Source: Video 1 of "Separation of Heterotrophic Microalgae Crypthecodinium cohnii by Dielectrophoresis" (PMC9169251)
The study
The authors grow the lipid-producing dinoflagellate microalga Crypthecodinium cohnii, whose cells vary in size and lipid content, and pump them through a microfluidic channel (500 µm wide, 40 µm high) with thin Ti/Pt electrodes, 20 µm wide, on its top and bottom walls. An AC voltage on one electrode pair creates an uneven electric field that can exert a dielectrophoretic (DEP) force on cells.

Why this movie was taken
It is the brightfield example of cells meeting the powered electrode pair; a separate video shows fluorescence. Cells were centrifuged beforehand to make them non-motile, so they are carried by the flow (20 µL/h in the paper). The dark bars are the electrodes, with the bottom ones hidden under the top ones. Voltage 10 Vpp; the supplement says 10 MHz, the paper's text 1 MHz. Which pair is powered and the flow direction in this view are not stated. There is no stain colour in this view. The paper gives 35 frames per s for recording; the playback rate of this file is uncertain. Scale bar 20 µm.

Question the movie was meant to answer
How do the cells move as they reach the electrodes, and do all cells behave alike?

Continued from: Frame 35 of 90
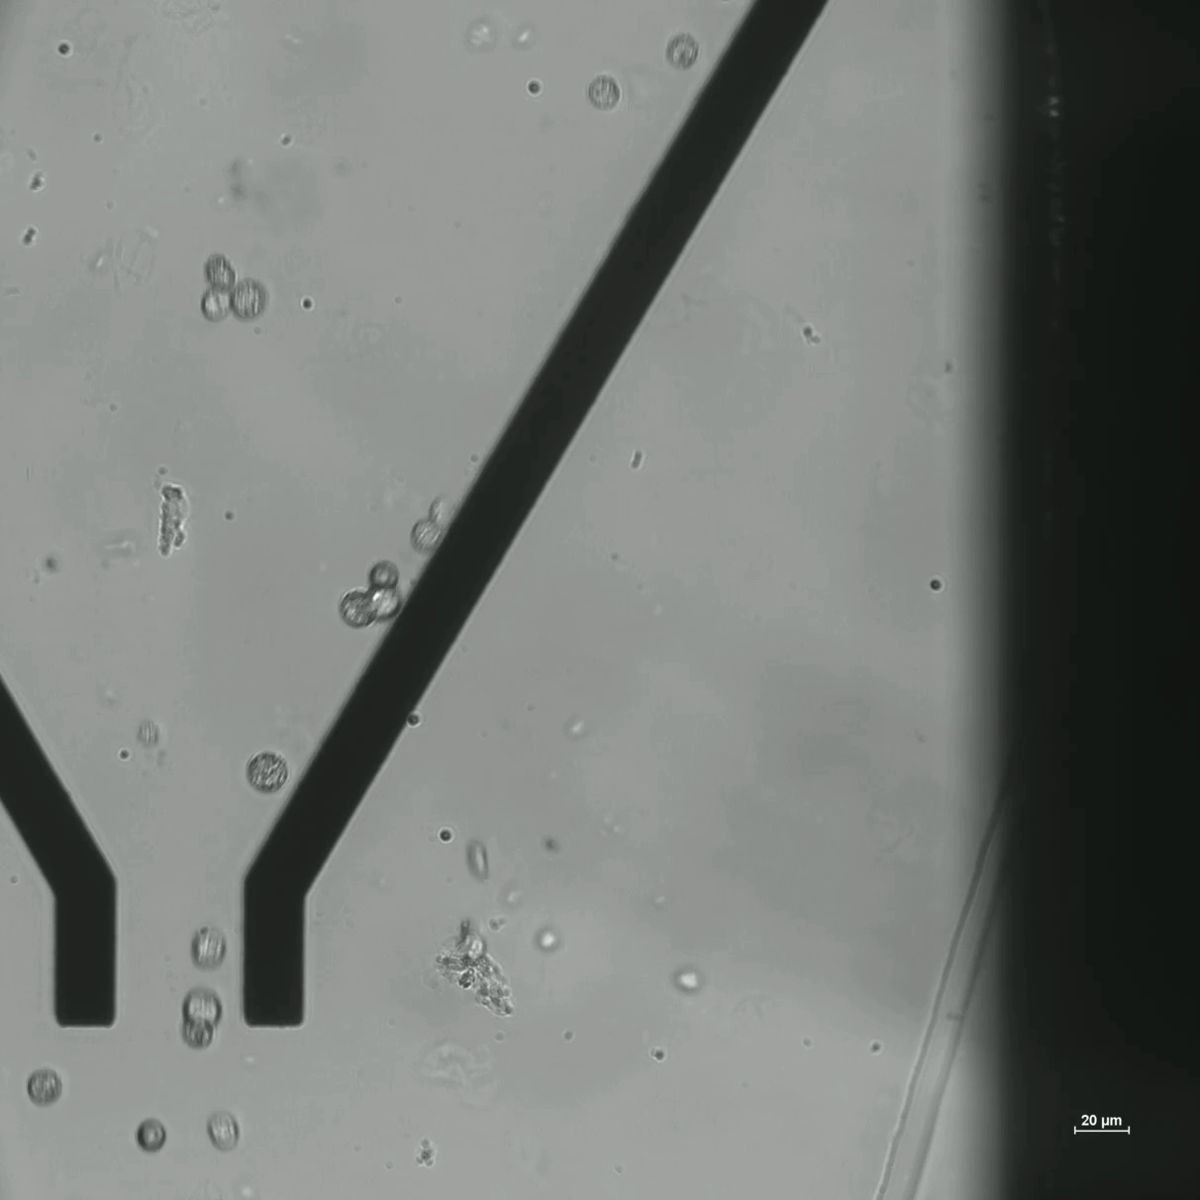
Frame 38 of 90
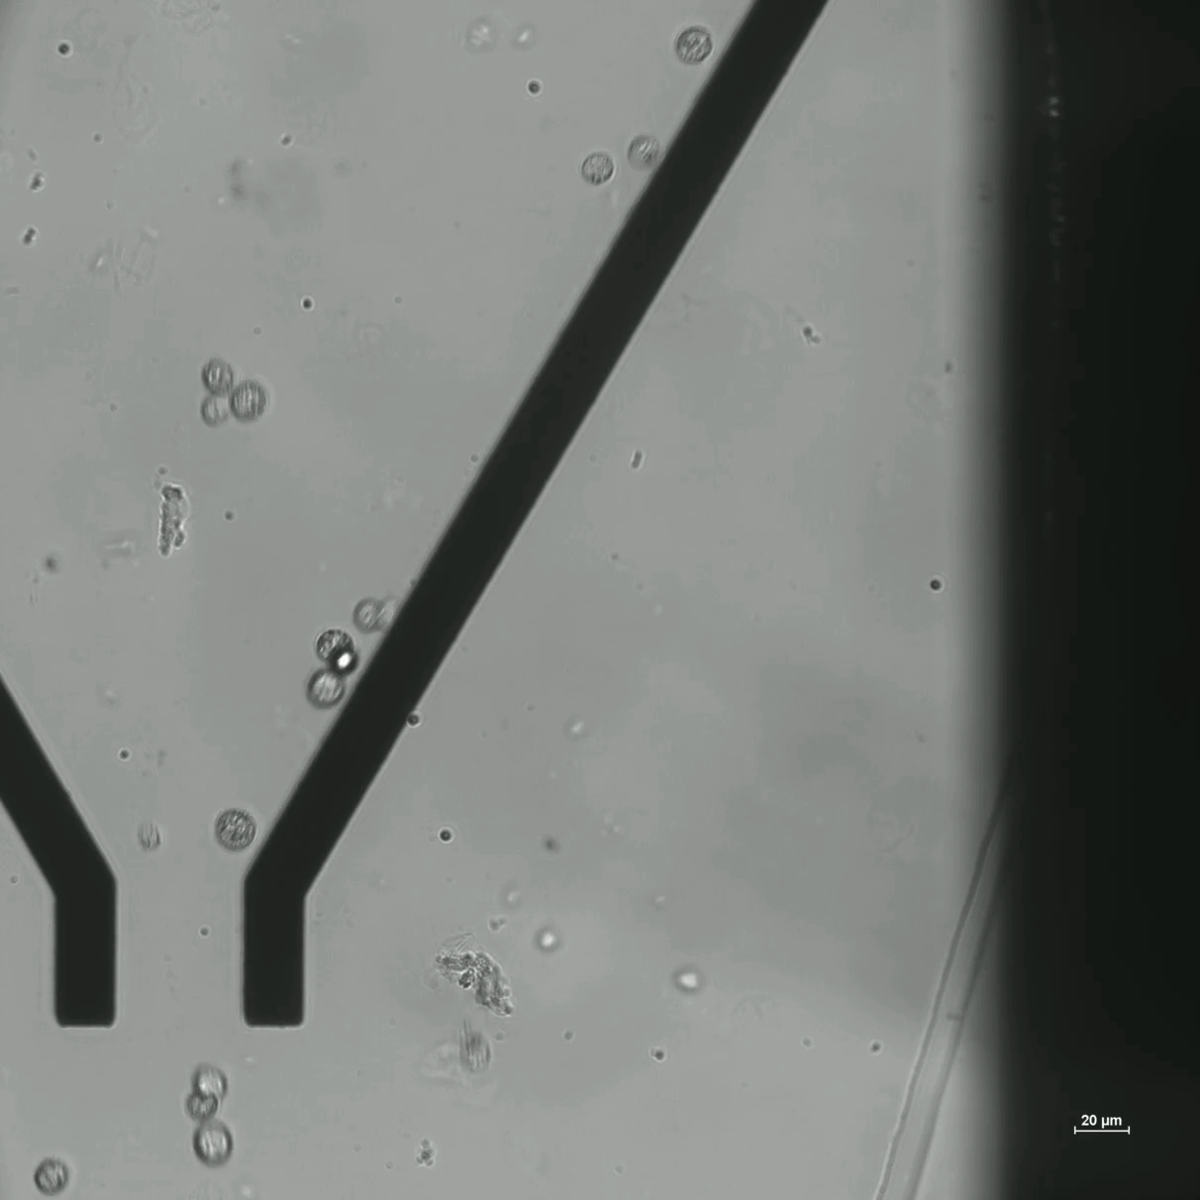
The flow is now unscrambling groups that only looked stuck together. At the gap's exit, the faster cell passed over its slower neighbour's outline and now leads it, confirming different heights, while the next cell has caught that neighbour.

The refractive body's trio is also re-ordering. The body and its partner advanced about 17–20 µm per recorded step and passed the slower leader (7–10 µm), with the partner now in front. Those two have never lost contact while turning end over end, so they look attached and rolling along the edge, whereas the slow cell was only temporary company. The body has turned sharply bright again, probably because its height or orientation changed as the couple rolled.

The sharply focused slow cell slides steadily at about 12 µm, just clear of the metal, so a balance of negative DEP and drag is holding it. Upstream, the recent arrival near the electrode has now turned along it, and a newer, slower cell veers from farther out.

One crosser has moved past the debris without sticking; the other cannot be resolved. No new crossing is visible.

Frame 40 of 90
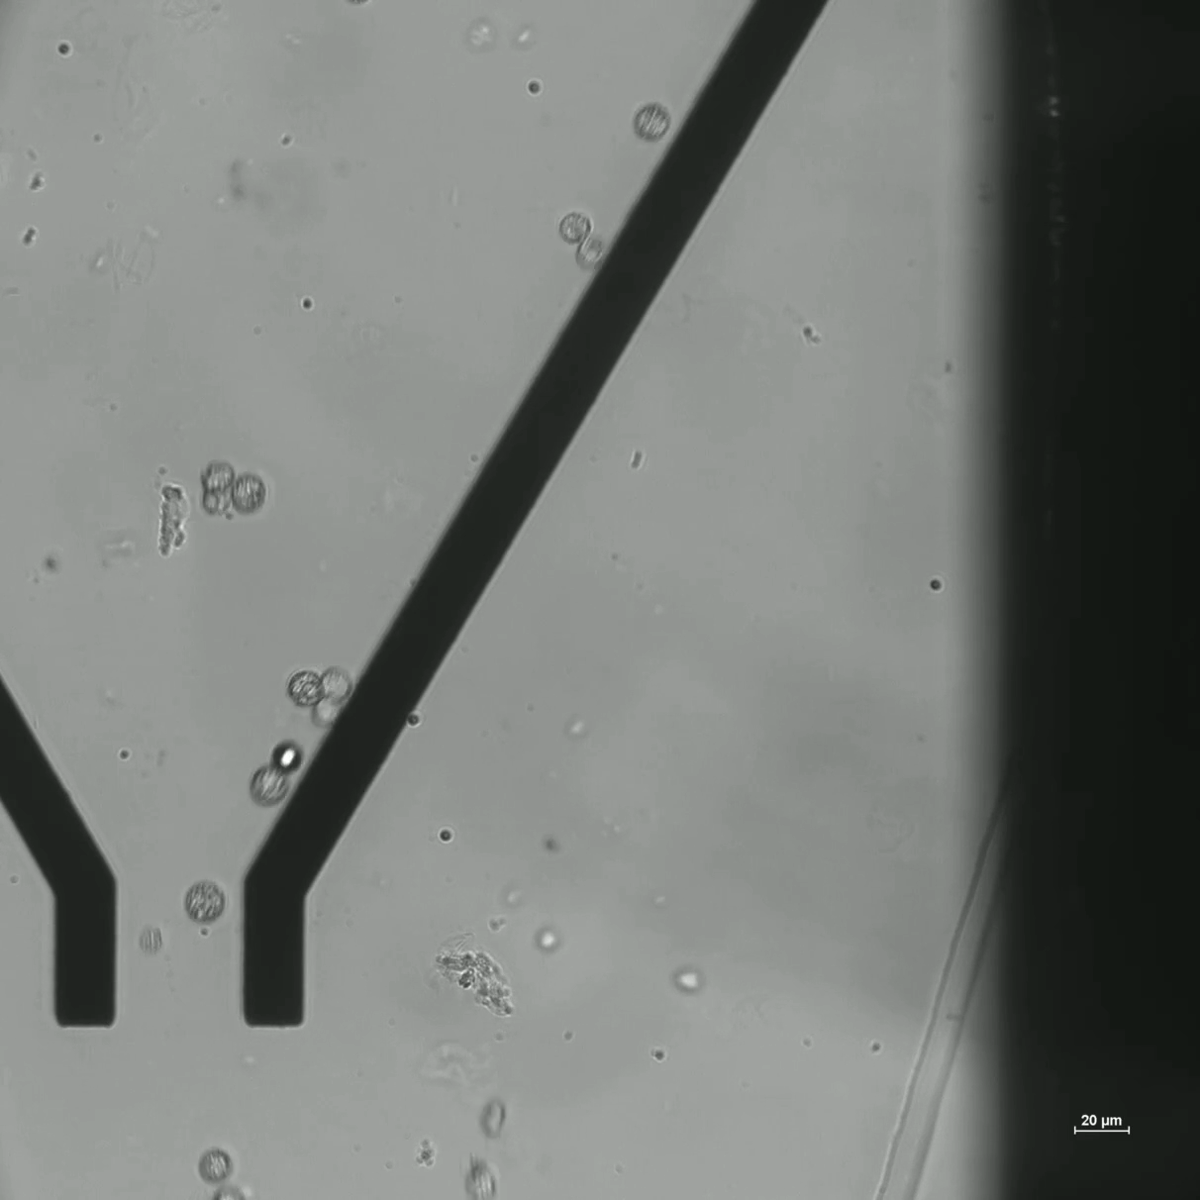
The flow is pulling the refractive body's trio apart: the body and its partner slide on together at about 20 µm per frame, while the former leader follows at only about 9 µm and a clear space opens behind them. The couple has now touched since frame 27 through a full reordering, which strengthens the case that they are attached; the laggard was only overlapping or loosely associated, probably at a different height. The attached pair has caught the laggard and swung into line with the edge, probably through shear and DEP, so overlap there need not mean new binding.

The sharply focused slow cell has cleared the bend and sped up to about 15 µm while still shifting toward mid-gap, as expected when DEP stops opposing its advance. Upstream, a fast cell beside the metal overtakes a slower one that veers from farther inside the funnel, again fitting a balance between drag and repulsion.

The second crosser has emerged from the debris without sticking. No new crossing is visible.

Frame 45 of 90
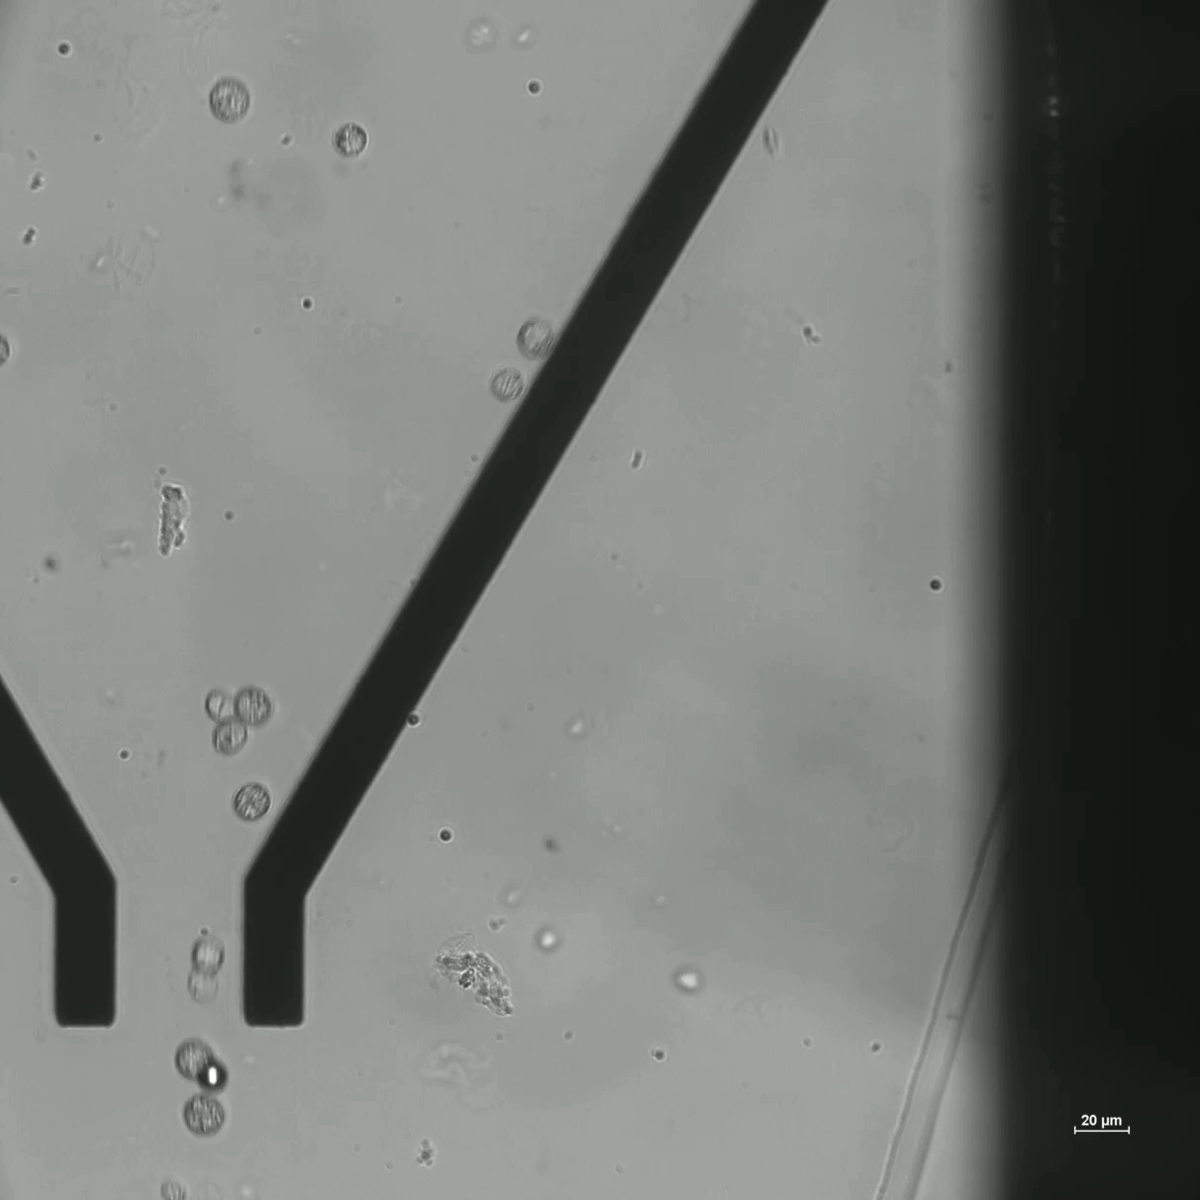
The barrier still separates cells by how deeply they enter it. A fast, blurred cell overtook its sharper neighbour (about 22 versus 13 µm per frame), sank to a sliver over three frames and is now hidden beneath the metal, close to where the earlier crossers disappeared, so crossing is possible but unproven. Farther upstream, a narrow, pale body only about 4–5 µm wide has appeared just beyond the same electrode. It is smaller than the cells around it, so it may be a fragment, and it either crossed underneath or entered the view already beneath the metal. The leaking cells seen so far are mostly fast and blurred, which hints that height in the flow matters, although effective volume or polarizability could also contribute.

The attached pair slid past the slow cell at about 22 versus 9 µm per frame and is now in the gap, still joined. This rules out lasting binding between pair and laggard. The refractive body and its companion turned over while staying in contact and overtook nothing yet, merely catching the cell ahead. Their joint turning fits shear rolling an attached couple. The three-cell cluster rearranged but remains together.

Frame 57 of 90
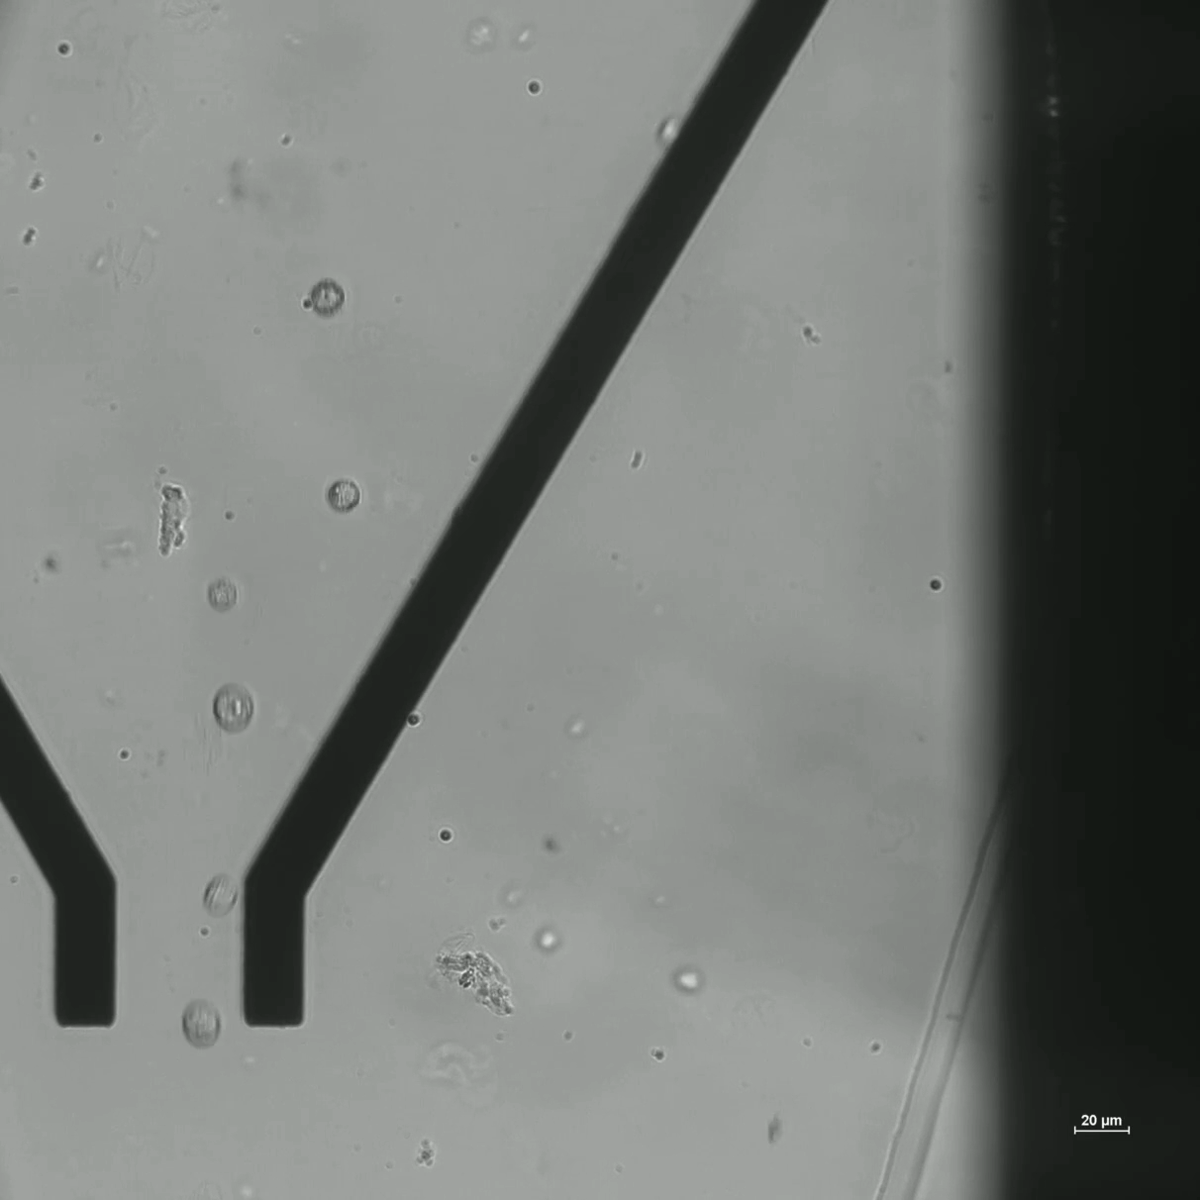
The barrier is leaking and guiding at the same time. The cell hidden beneath the strongly guiding arm did cross: it emerged beyond the metal and ran nearly straight downstream at about 29 µm per frame. It came out near where the earlier crossers did, around the middle of the slanted arm. Drag therefore carried it through the negative-DEP barrier. Two fast cells slid past that same stretch and were guided instead, so place alone does not decide; the larger overlapped, then passed, the smaller and led it into the gap. Their separation rules out lasting attachment and fits different heights.

Two later arrivals, moving at about 25–27 µm per frame, narrowed gradually as they slid along the same arm and are now almost wholly hidden, again at its middle, so their outcome is open.

At the opposite arm, a cell moving at only about 13 µm per frame went beneath the metal with little turning. Comparably slow cells were turned on the other arm, which strengthens the case for a weak or unpowered arm here.

The three-cell cluster rolled past the bend and left the gap still together, supporting attachment.

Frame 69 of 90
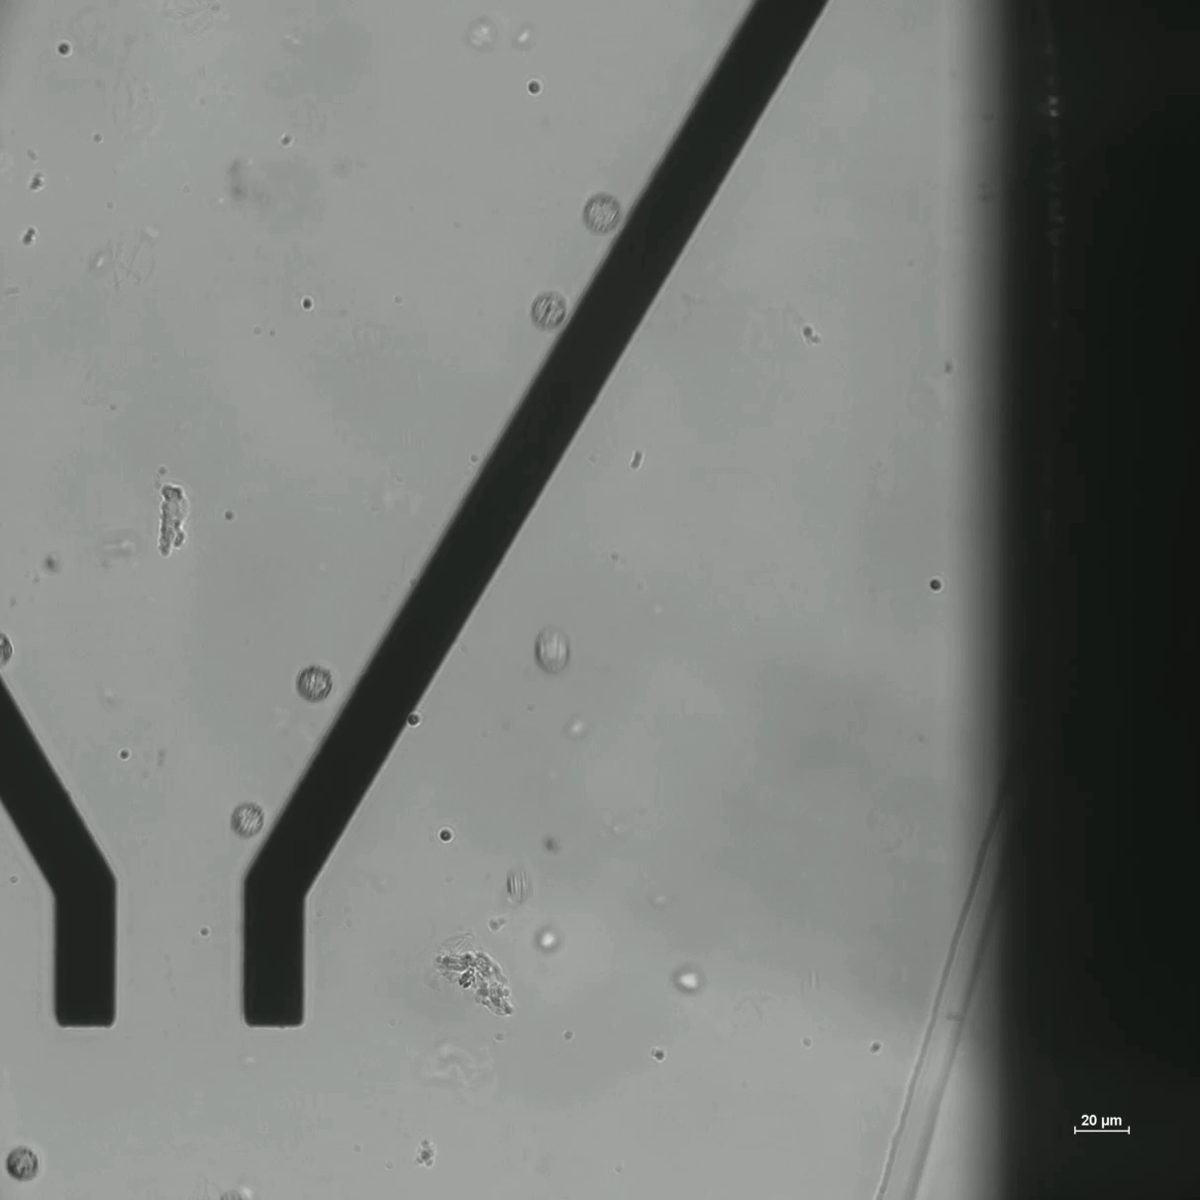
Leaks through the strongly guiding arm are clustering at one place, so approach speed is not the whole explanation. The two cells left beneath it both crossed, and two later ones, one small (about 8–9 µm wide) and one larger, emerged as well. All four first slid along the arm, sank gradually under the metal, and were last seen at its inner edge within the middle stretch, about 70 µm long, that the earlier crossers also used. Beyond the metal they ran nearly straight at about 25–32 µm per frame. A locally weaker field there could let cells through; in similar slanted top-and-bottom electrodes, insulated gaps do this for small cells (PMC7570220). Here that is a guess. All were blurred and fast, so they probably travelled near mid-height, where drag is greatest. Cells arriving at about 11–13 µm turned clear of the metal, but they met the arm beyond that stretch and did not test it. Earlier fast cells were guided past it, so volume or polarizability may still matter.

At the opposite arm, the slow cell emerged and continued straight at about 13 µm per frame, a speed the other arm handles easily. This makes a weak or unpowered arm the likeliest reading, superseding my frame 28 idea that its drag overcame a barrier.

Two crossers passed over stationary debris without sticking.

